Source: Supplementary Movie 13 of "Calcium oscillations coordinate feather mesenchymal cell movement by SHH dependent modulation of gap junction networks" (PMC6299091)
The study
The authors use embryonic chicken dorsal skin, and cells dissociated from it, to ask which calcium channels and gap junctions are active in feather mesenchyme and what they do in feather bud elongation.

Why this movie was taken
It is part of the tests of calcium channels in single cells. Mesenchymal cells from stage H&H 35 skin were dissociated, cultured on glass and loaded with the calcium dye Fura-2. They were treated with 10 µM lanthanum (La3+), a blocker of CRAC channels (calcium release activated calcium channels). The legend also refers to responses to KCl, which depolarises the membrane; when each solution was applied is not stated. Single panel. Pseudocolour shows the ratio of Fura-2 fluorescence at 350 nm to 380 nm excitation, a readout of cytoplasmic calcium; the colour scale is in the paper's Fig. 3c and is not printed in the frames. The clock appears to be min:s, from 00:00 to 09:58. Recorded at room temperature. Scale bar length not stated for the movie.

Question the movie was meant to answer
Does cytoplasmic calcium change in these cells during the treatments, in which cells, in which direction and when?

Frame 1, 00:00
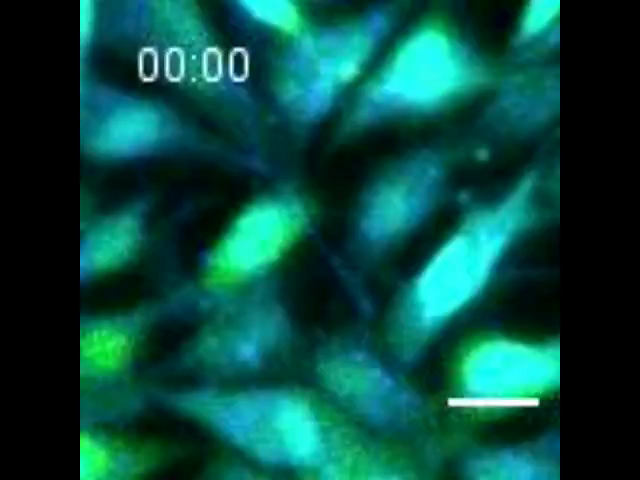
These are feather-forming dermal mesenchymal cells, freed from embryonic chicken skin and now spread on glass as fibroblast-like cells, some spindle-shaped with a long tapering process, many lying close together or overlapping. Such cells generally keep cytoplasmic calcium near 100 nM by pumping it out of the cell and into the endoplasmic reticulum. It can rise when stores release calcium, when STIM proteins sense emptied stores and open Orai (CRAC) channels, or, if the cells express them, when depolarisation opens voltage-gated channels. KCl tests the voltage-gated route and La3+ the CRAC route, although La3+ can also block other calcium channels.

At the start the cells look like a mostly resting but uneven population. Most share a similar Fura-2 ratio hue, while the oval cell near the centre and a few at the left margin differ, which probably means somewhat higher calcium, though without the printed scale I cannot be sure. The spindle cell's body outshines its thin process at a similar hue, so that contrast probably reflects cell thickness and dye content more than a calcium gradient. One frame cannot separate stable differences in baseline from a transient caught midway, nor show whether La3+ is already present.

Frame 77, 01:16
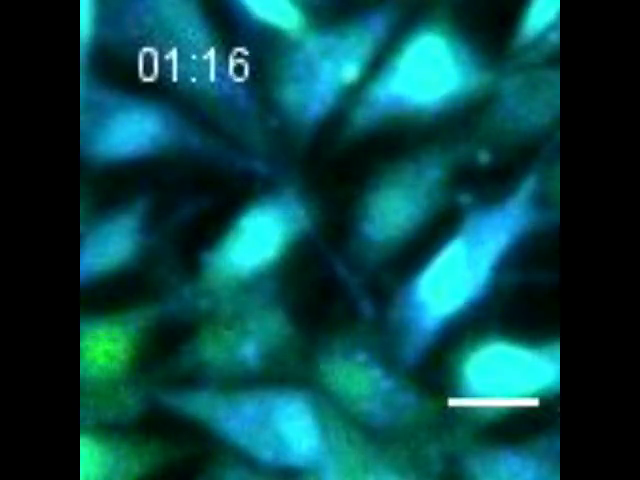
Most of the cells are slowly lowering their cytoplasmic calcium, if the ratio scale runs in the usual direction. The oval central cell drifts from its distinct starting hue to that of its neighbours, fastest in the first 25 to 40 s, so its raised level was not a stable baseline. The cell to its upper left, the spindle cell and the triangular cell near the bottom shift the same way. The cell at the lower left margin stays high, the dim cell right of the oval one holds its level, and the dim cell below it dips until about 00:30 and then climbs back slightly above its start. These exceptions argue against a purely uniform optical drift, though the dark gaps between cells drift down too, so background may contribute in dim cells.

Such a slow decline fits pumps clearing calcium faster than it enters, either as an earlier rise subsides or because La3+ is blocking resting entry; without application times I cannot choose. The spindle cell's process now differs in hue from its body, but display saturation in the thick body may hide a similar fall there. No cell shows an abrupt rise like that expected from strong depolarisation-driven entry.

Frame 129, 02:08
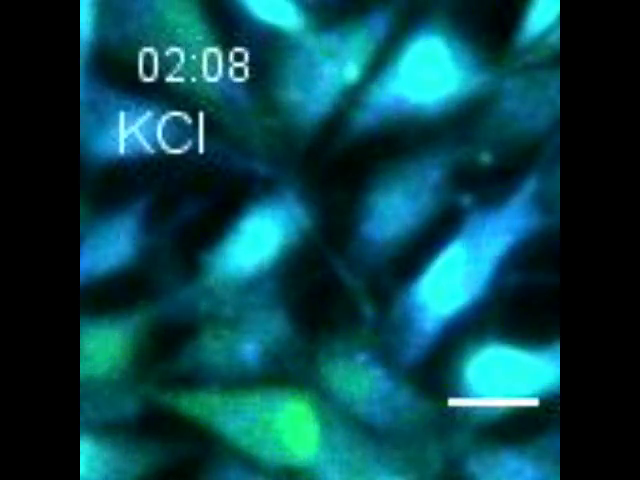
KCl raises cytoplasmic calcium strongly but briefly in a minority of cells. Ratios hold nearly steady until 01:58. At 01:59, when the KCl label appears, the triangular cell near the bottom jumps in both body and tapering end, peaks at about 02:01 to 02:04 and is already falling at 02:08, with the label still on. The flat, dim cell at the upper left follows the same course, and its ratio shifts about as far as in the triangular cell's tapering end, so it is dim rather than weakly responsive. A start within about a second fits depolarisation opening voltage-gated channels, probably expressed or available in only some cells, although store release could add to the rise. The early decline suggests that channels inactivate while pumps take over, unless KCl is already being diluted.

Many other cells tick up for 1 to 3 s at the onset and then drop. By 02:08 the two cells at the lower left margin and the dim cells right of, and below and right of, the oval one lie under their starting level. Depolarisation may do this in cells with few such channels, by reducing the electrical pull on calcium entry. The shared brief uptick could be a small real entry or a solution-exchange effect.

Because KCl is the first labelled treatment, La3+ now looks a less likely cause of the earlier decline.

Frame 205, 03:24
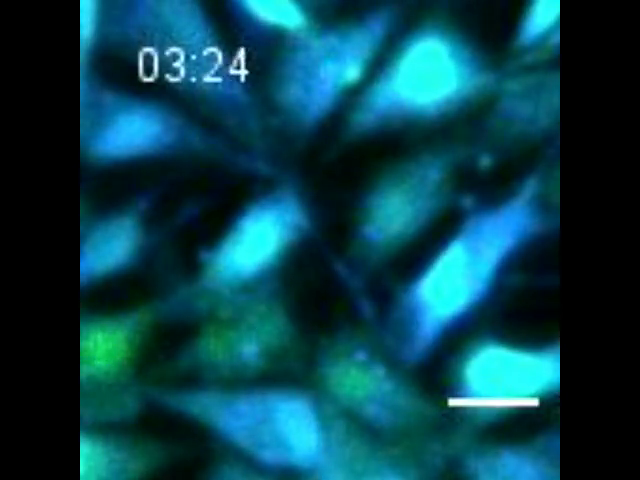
The KCl-responsive cells have cleared their calcium load quickly. The triangular cell loses most of its rise by 02:21 and settles by about 02:33, and the flat cell at the upper left is also nearly down by 02:21. The KCl label goes at 02:10, but the fall had begun several seconds earlier, so channel inactivation probably started the decline and repolarisation on washout then closed the remaining voltage-gated channels while pumps removed the calcium.

The cells that fell in KCl do the reverse. The upper of the two lower left margin cells and the dim cell right of the oval one regain most of their loss by about 02:33, roughly 20 s after the label goes, and stay up; the lower margin cell recovers only partly. This rebound strengthens the idea that depolarisation had reduced the electrical pull on calcium entering through channels that do not need voltage to open, possibly CRAC channels. In cone photoreceptors, resting calcium likewise follows the driving force on tonic entry (PMC2725299).

The cell at the left margin, level with the oval cell, rises later, peaks near 02:46 to 02:59 and is mostly back by 03:24. Its delay suggests a spontaneous transient, perhaps store release, rather than direct KCl entry. The oval and spindle cells barely change.

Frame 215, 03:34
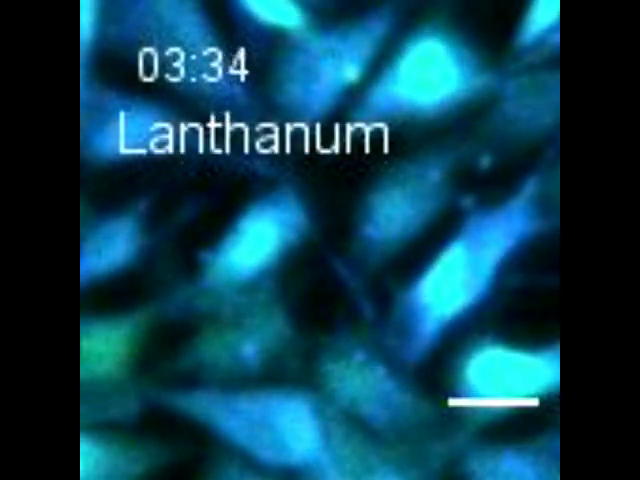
Lanthanum is lowering cytoplasmic calcium in nearly all the cells, most steeply in those with the highest ratios, so their resting level probably depended on continuing entry through La3+-sensitive channels. Ratios stay level until about 03:28. After the Lanthanum label appears at 03:29, the upper of the two lower left margin cells, the dim cell right of the oval one and the dim cells below it fall clearly by 03:34. Once entry is blocked, calcium pumps that had been balancing it would pull the level down within seconds. In cones too, 10 µM La3+ lowers resting calcium and suppresses most store-operated entry (PMC2725299).

The KCl-responsive cells fall as well. The triangular cell's tapering end and the flat upper left cell start down at the same moment, though by less, so cells with effective voltage-gated channels also appear to keep some La3+-sensitive entry open at rest. The thinner parts of the oval and spindle cells begin a small fall; their bright bodies show none, but saturation would hide it.

The margin cell and the cell right of the oval one also fell in KCl and rebounded afterwards, which strengthens the case for voltage-independent entry. CRAC channels fit, but La3+ blocks other channels too, and a solution-exchange effect in dim cells remains possible.

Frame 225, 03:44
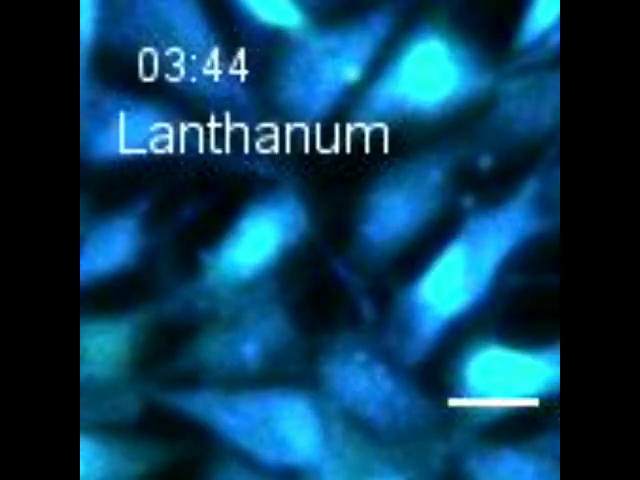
Lanthanum keeps draining calcium from the cells that had the highest ratios, so they now approach their neighbours' level. This suggests that much of the baseline difference between cells came from differences in La3+-sensitive entry rather than in pumping or dye. The dim cells right of and below the oval cell are still falling at 03:44, but less steeply than in the first seconds. The upper of the two lower left margin cells falls too but stays above the rest, so it probably started with more entry or clears calcium more slowly. Dim cells at the upper left and upper right drift down as well.

The triangular cell's tapering end and middle continue down together with these cells, so the KCl-responsive cell shares the La3+-sensitive entry. The thinner parts of the oval and spindle cells also edge down, while their saturated bodies cannot report it.

A continuous fall over about 15 s makes a brief solution-exchange artefact less likely, though a lasting background change could still affect dim cells. La3+ can also inhibit plasma-membrane calcium pumps at high doses, but clearance is evidently still working here.

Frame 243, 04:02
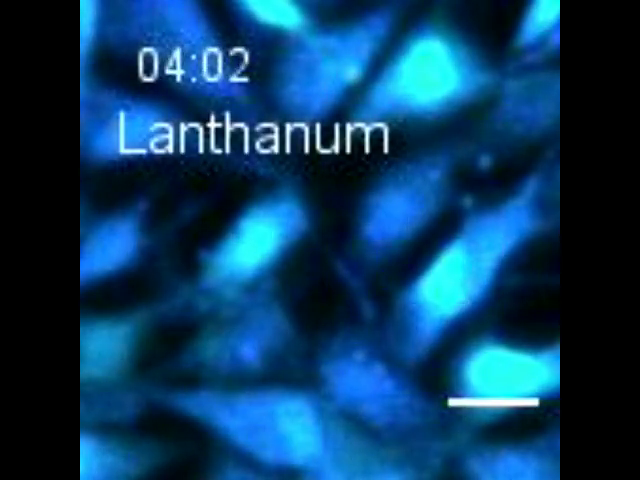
With entry still blocked, the mesenchymal cells are settling slowly toward a lower calcium level. The upper of the two lower left margin cells, the slowest to clear, keeps falling gradually and ends much closer to its neighbours. The dim cells below and right of the oval cell, and the faint cell area beside the triangular cell, also drift lower. The two KCl-responsive cells, triangular and flat upper left, keep falling too.

A fast fall followed by a slow tail is expected when entry drops: pumps export less as calcium falls, and calcium leaving buffers and stores probably prolongs the decline. The similar drift across many dim cells and in the gaps between cells leaves room for a background contribution, but the bright flanks of the triangular cell fall as well, which background would shift little.

No cell shows a clear rise or rebound under La3+. Since La3+ can itself bind Fura-2 and mimic calcium, this also argues against much of it entering the cells. The oval and spindle cells edge down where they are thin, with saturation still limiting the reading in their bodies.

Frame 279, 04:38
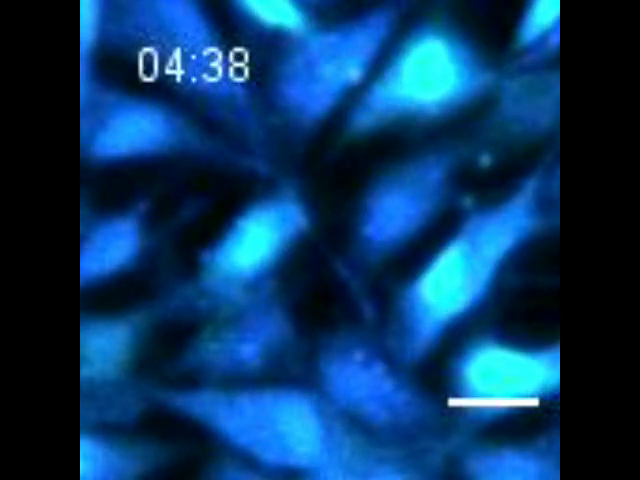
Calcium entry appears to stay blocked, or at least not to recover, after the Lanthanum label disappears at about 04:10. No cell shows a lasting rebound by 04:38. The dim cells right of and below the oval cell hold their low ratios or drift slightly lower, and the upper of the two lower left margin cells wavers up slightly until about 04:15 and then resumes its fall. After the KCl label went, by contrast, the margin cell and the cell right of the oval one recovered most of their loss within roughly 20 s. Repolarisation quickly restores the electrical pull on calcium, whereas La3+ probably leaves its channels more slowly. The label may also mark only the start of treatment, so La3+ could still be in the bath.

The triangular cell drifts slightly lower still, and its saturated core and that of the oval cell shrink a little. This continues the decline that began with La3+, although gradual dye loss or background drift could contribute to changes this small.

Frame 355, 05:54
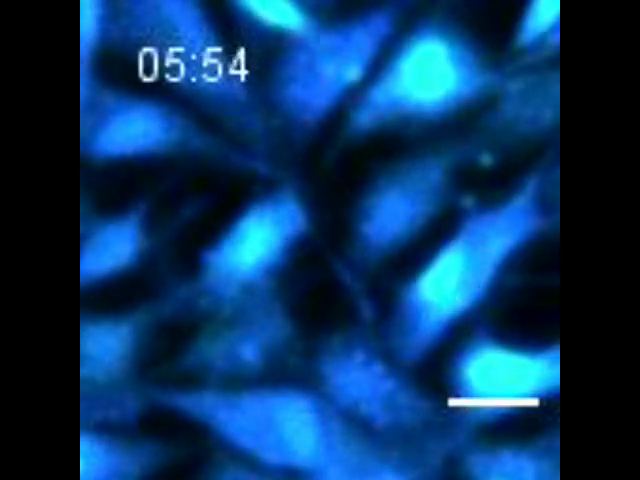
The mesenchymal cells hold a low, nearly steady calcium level for more than a minute, so pumping and whatever entry and leak remain are close to balanced. The upper of the two lower left margin cells finishes its slow tail by about 05:00 and now nearly matches its neighbours.

One local transient breaks the quiet. The thin process between the oval and spindle cells raises its ratio at about 04:53, within 2 s, and returns most of the way by about 05:10, while the cell bodies around it hold steady. No label is shown, so this is probably a spontaneous event, such as brief store release or channel opening confined to that stretch; its owner cannot be identified. A faint cell at the upper right also rises a little near the same time and subsides.

The dim cells right of and below the oval cell, and the cell at the left margin, creep slightly upward from their lowest ratios. A few La3+-sensitive channels may be reopening, or stores may be leaking calcium, but changes this small in dim cells could come from background. Any recovery remains far weaker than the quick rebound after KCl, which fits persistent block. The triangular cell stays low, and the oval and spindle cells only drift slightly further down at their edges.

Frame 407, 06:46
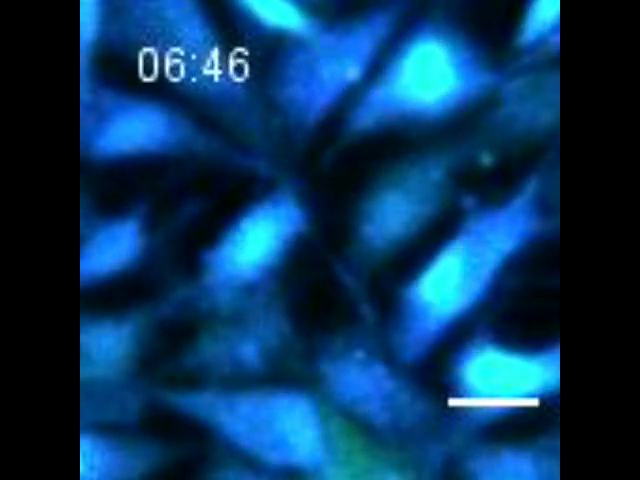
Calcium activity returns in individual mesenchymal cells after the long quiet period. The faint cell against the triangular cell's broad end stays low until about 06:32. Its rise then appears first at the end tucked against the triangular cell, by 06:35, covers the visible cell within about 5 s and is still edging up at 06:46. A jump that spreads along one cell fits regenerative release of stored calcium through IP3 receptors, though a sudden opening of entry channels remains possible; background drift cannot explain it.

The dim cell right of the oval one also rises, but more gradually, from about 06:25 to 06:46. Because La3+ lowered this cell earlier, recovering entry as the blocker leaves is plausible, though store release could look similar.

The triangular cell, which responded to KCl, rises only slightly, starting at about 06:27, before its neighbour's jump and alongside a similar creep in the flat upper left cell. This looks like slow recovery of entry rather than calcium passed from the neighbour, though the cells may still be coupled. The oval and spindle cells stay essentially steady.

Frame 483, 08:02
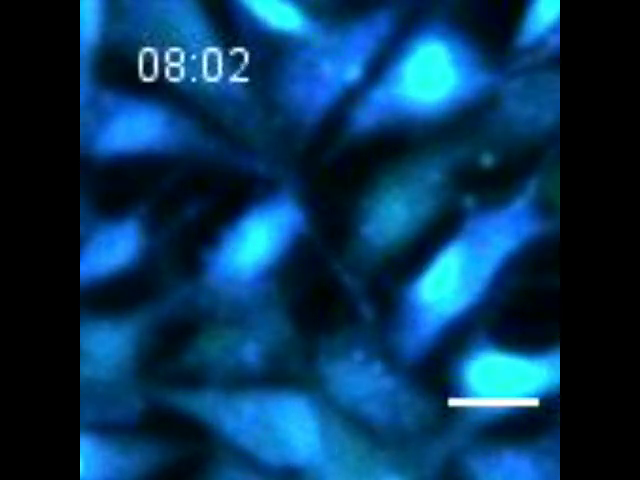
Individual mesenchymal cells are now raising and clearing calcium on their own schedules. The faint cell beside the triangular cell peaks near 06:50, then declines gradually, and at 08:02 it still keeps roughly half of its rise. The triangular cell lost most of its KCl response within about 20 s, so this longer event probably needed continued store release or entry while pumps worked, perhaps store release followed by CRAC entry. Slower clearance in this cell is also possible.

The dim cell right of the oval one climbs until about 07:24 and then stays raised, as expected if La3+-sensitive entry is recovering to a new balance with pumping. The dim cell directly below the oval cell steps up at about 06:55 to 07:02 and then settles at a slightly raised level. The dim cell below and to the right of the oval cell rises later, mainly by 07:49, while a faint cell at the upper right rises near 07:11 and falls back. Such staggered timing argues against a single solution change or optical drift.

The triangular cell and the flat upper left cell creep up slightly, too smoothly to show calcium passing from a neighbour. The oval and spindle bodies remain nearly steady.

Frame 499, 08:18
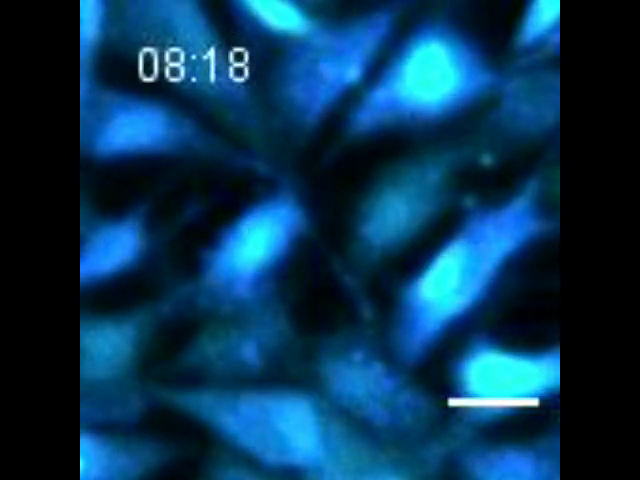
The mesenchymal cells make no clear new calcium move over these 16 s, so entry, release and pumping are nearly balanced in each cell, though at different levels. The dim cell right of the oval one keeps its raised ratio. A plateau lasting nearly a minute since about 07:24 fits sustained entry, probably through recovering La3+-sensitive channels, better than one brief emptying of stores, although repeated release could also hold it up.

The faint cell beside the triangular cell stays near its neighbours' level without a second rise, so its earlier event looks like a single long transient so far, not part of a fast oscillation. The upper of the two lower left margin cells may be edging up, and the dim cell below the oval one may be slipping down, but both shifts are close to frame-to-frame flicker. The oval, spindle and triangular cells hold steady, with saturation still limiting the reading in the brightest bodies.

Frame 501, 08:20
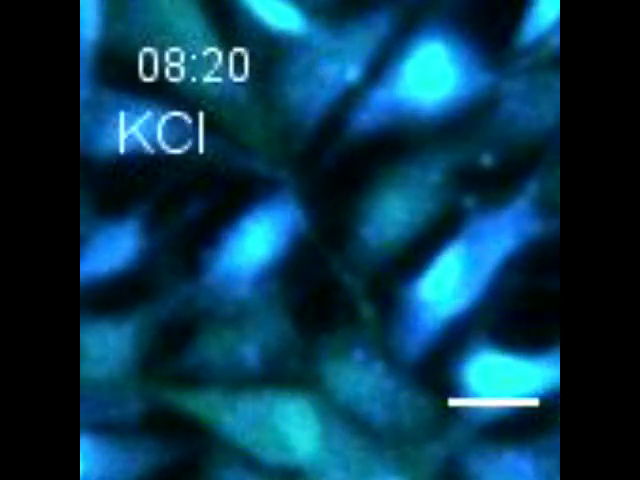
KCl has again raised cytoplasmic calcium in the triangular cell, so this cell can still respond to depolarisation after the La3+ treatment. Its body and tapering end jump by 08:19, when the label appears, and climb further by 08:20. A rise within about a second fits voltage-gated channels opening, with store release possibly adding to it. The flat, dim cell at the upper left also rises again, so responsiveness looks like a lasting property of particular cells, probably reflecting which channels they express. La3+ can block voltage-gated channels too, so it has either washed off enough or left a working fraction; two seconds cannot show whether the response is full-sized.

Most other readable cells tick up more weakly, as they did at the first KCl onset. They include the dim cell below and right of the oval cell, and also the dim cell right of the oval one and the upper of the two lower left margin cells, which fell later in the first KCl. So widespread and brief a start could be a small real entry or a solution-exchange effect. The oval and spindle bodies barely change.

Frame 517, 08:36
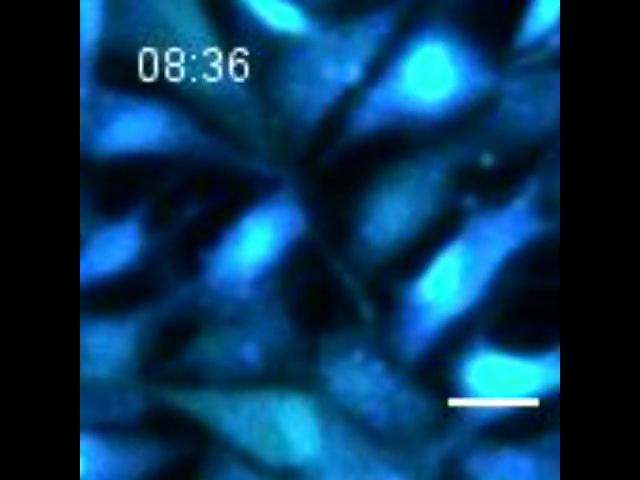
The KCl-responsive cells hold a smaller calcium rise than in the first KCl, then clear it as the label goes. The triangular cell stays at its highest ratio from about 08:22 to 08:28, but its shift on the ratio display is only about half as large as the first time, and the flat upper left cell's is similarly reduced. In the study's recording of repeated KCl without a blocker (Supplementary Movie 7) strong responders do not weaken like this, so residual La3+ on voltage-gated channels is a likely cause; lasting inactivation or a lower starting level could also contribute. The label goes at about 08:30. The triangular cell falls from then and is well down by 08:36, as expected if repolarisation closes voltage-gated channels and pumps catch up. The flat cell declines over the same period, starting slightly earlier.

The cells that fell in the first KCl fall again. After their brief uptick, the dim cell right of the oval one drops below its starting level by about 08:25, and the upper of the two lower left margin cells by about 08:28, both while KCl is still labelled. This repeated opposite response supports a weaker electrical pull on voltage-independent entry, and suggests that such entry had partly recovered after La3+. Neither cell has clearly rebounded by 08:36.

The cell below and right of the oval cell also drops from its brief rise, so solution exchange remains possible there. The oval and spindle bodies stay steady.

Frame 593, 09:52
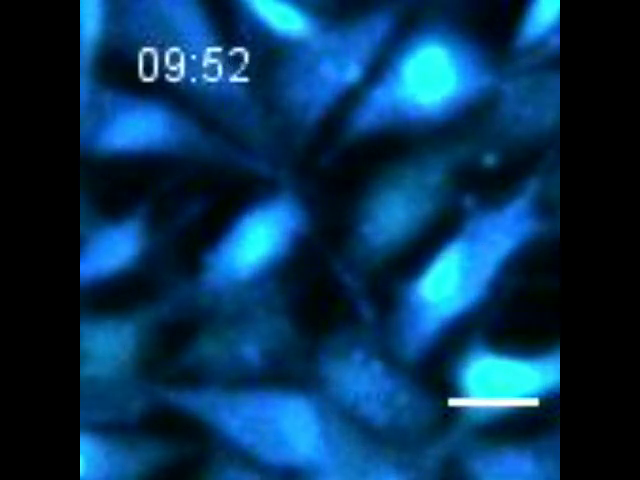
The KCl-responsive cells finish clearing their calcium, a fast fall followed by a slow tail as pumps work against a shrinking load. The triangular cell is much lower by 08:49, changes only slightly after 09:01 and is steady from about 09:14. The flat upper left cell follows a similar course. The thin process near the centre loses its raised ratio over the same period and lines up with the flat cell's tapering end, so it may belong to it; if so, the process took part in the response too. The tail looks somewhat longer than after the first KCl although the load was smaller, perhaps from slower washout or clearance.

The dim cell right of the oval one recovers slightly by about 09:01 and then holds. The upper lower-left margin cell recovers by about 08:54 and keeps creeping upward to the end of the interval. This weaker, less regular rebound still fits returning electrical pull on voltage-independent entry, but does not identify CRAC channels. The oval and spindle bodies stay steady.

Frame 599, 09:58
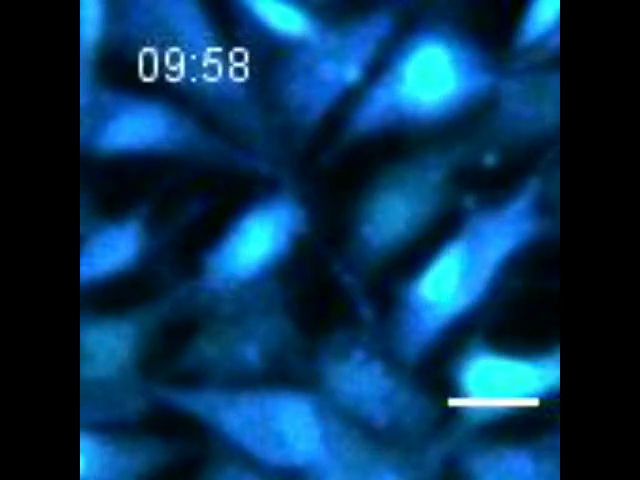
The mesenchymal cells end the recording with calcium nearly balanced between entry, leak and pumping, and none makes a clear move in these last 6 s beyond frame-to-frame flicker. The triangular cell stays at the low level it reached after clearing its second KCl load. The dim cell right of the oval one and the upper lower-left margin cell keep slightly different ratios from their neighbours, so the cells still rest at somewhat different set points, probably because they differ in entry.

Over the whole movie, depolarisation raised calcium strongly in only a few cells, the same ones both times though less the second time, and lowered it in others. La3+ lowered it in nearly every cell that can be read, most in those with high resting ratios but also in the KCl-responsive triangular and flat cells. This fits La3+-sensitive, voltage-independent entry spread widely through the population, with effective voltage-gated entry added in some cells, so the two routes can share one cell. CRAC channels are candidates for the first, but La3+ is not selective enough to prove it, and saturation leaves the brightest cell bodies unresolved.

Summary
Dissociated feather mesenchymal cells set cytoplasmic calcium by balancing entry and store release against pumping, and individual cells strike that balance differently. If the ratio scale runs in the usual direction, most cells first lowered their calcium slowly, the oval one fastest in the opening 25 to 40 s. KCl (label 01:59 to 02:10) sharply raised calcium in the triangular cell and a flat upper left cell, peaking by about 02:04 and falling before the label went. Many other cells ticked up briefly, then several fell below their starting level and rebounded by about 02:33. Voltage-gated entry probably drove the strong rises, and a weaker electrical pull on voltage-independent entry the falls. Lanthanum (label 03:29 to 04:10) lowered calcium in nearly every readable cell, including both KCl responders, quickly at first and then slowly, leaving low levels through 05:54. This suggests that most cells had relied on some continuing La3+-sensitive entry. A thin process flashed at 04:53, and from about 06:25 some cells raised calcium individually, perhaps through returning entry or store release. A second KCl application (label 08:19 to 08:30) repeated the opposite responses, with about half the earlier shift in the responders, and calcium was nearly steady by 09:58.

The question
The movie answers much of it. Cytoplasmic calcium does change, in both directions. KCl raises it in the triangular and upper left cells (peaks near 02:01 to 02:04 and 08:22 to 08:28) and, after a brief uptick, lowers it in the upper lower-left margin cell and the dim cell right of the oval one (by 02:08 and by 08:25 to 08:28). Lanthanum lowers it from 03:29 in nearly all readable cells, steeply in those last two and other dim cells, and less but clearly in the triangular and flat cells, with partial recovery visible at 08:18. So the KCl-responsive cells also have La3+-sensitive resting entry. Bright bodies such as the oval and spindle cells are unresolved because of saturation, although their thinner parts also fall. Without a printed scale, a vehicle control or a CRAC-specific test, absolute levels and channel identity remain open.

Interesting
First, some cells lower calcium in KCl and also in La3+. They may carry voltage-independent entry, possibly CRAC, with few effective voltage-gated channels. Confidence is moderate: the fall repeated here, and similar falls follow each KCl pulse in the study's recording without blockers (Supplementary Movie 7), but solution exchange can affect dim cells. Test with background-corrected traces, sodium-replacement controls, patch clamp and Orai1 knockdown.

Second, the faint cell beside the triangular cell raised calcium abruptly from about 06:33. The rise spread along the cell within about 5 s, peaked near 06:50 and was only half gone by 08:02, without a matching rise in its neighbour. This could be store release sustained by entry, in a cell poorly coupled to the one it touches. Confidence is fairly high for the event and low for the cause. Test with IP3 receptor or CRAC inhibitors and dye transfer between touching cells.

Third, the KCl response after La3+ was about half the first on the ratio display, whereas repeated KCl without a blocker (Supplementary Movie 7) shows no such loss. La3+ may still have been blocking some voltage-gated channels, which would also limit its use as a CRAC probe. Confidence is moderate, since hue is not calibrated calcium and only two cells were compared. Test with KCl given during La3+, longer washout and patch clamp.

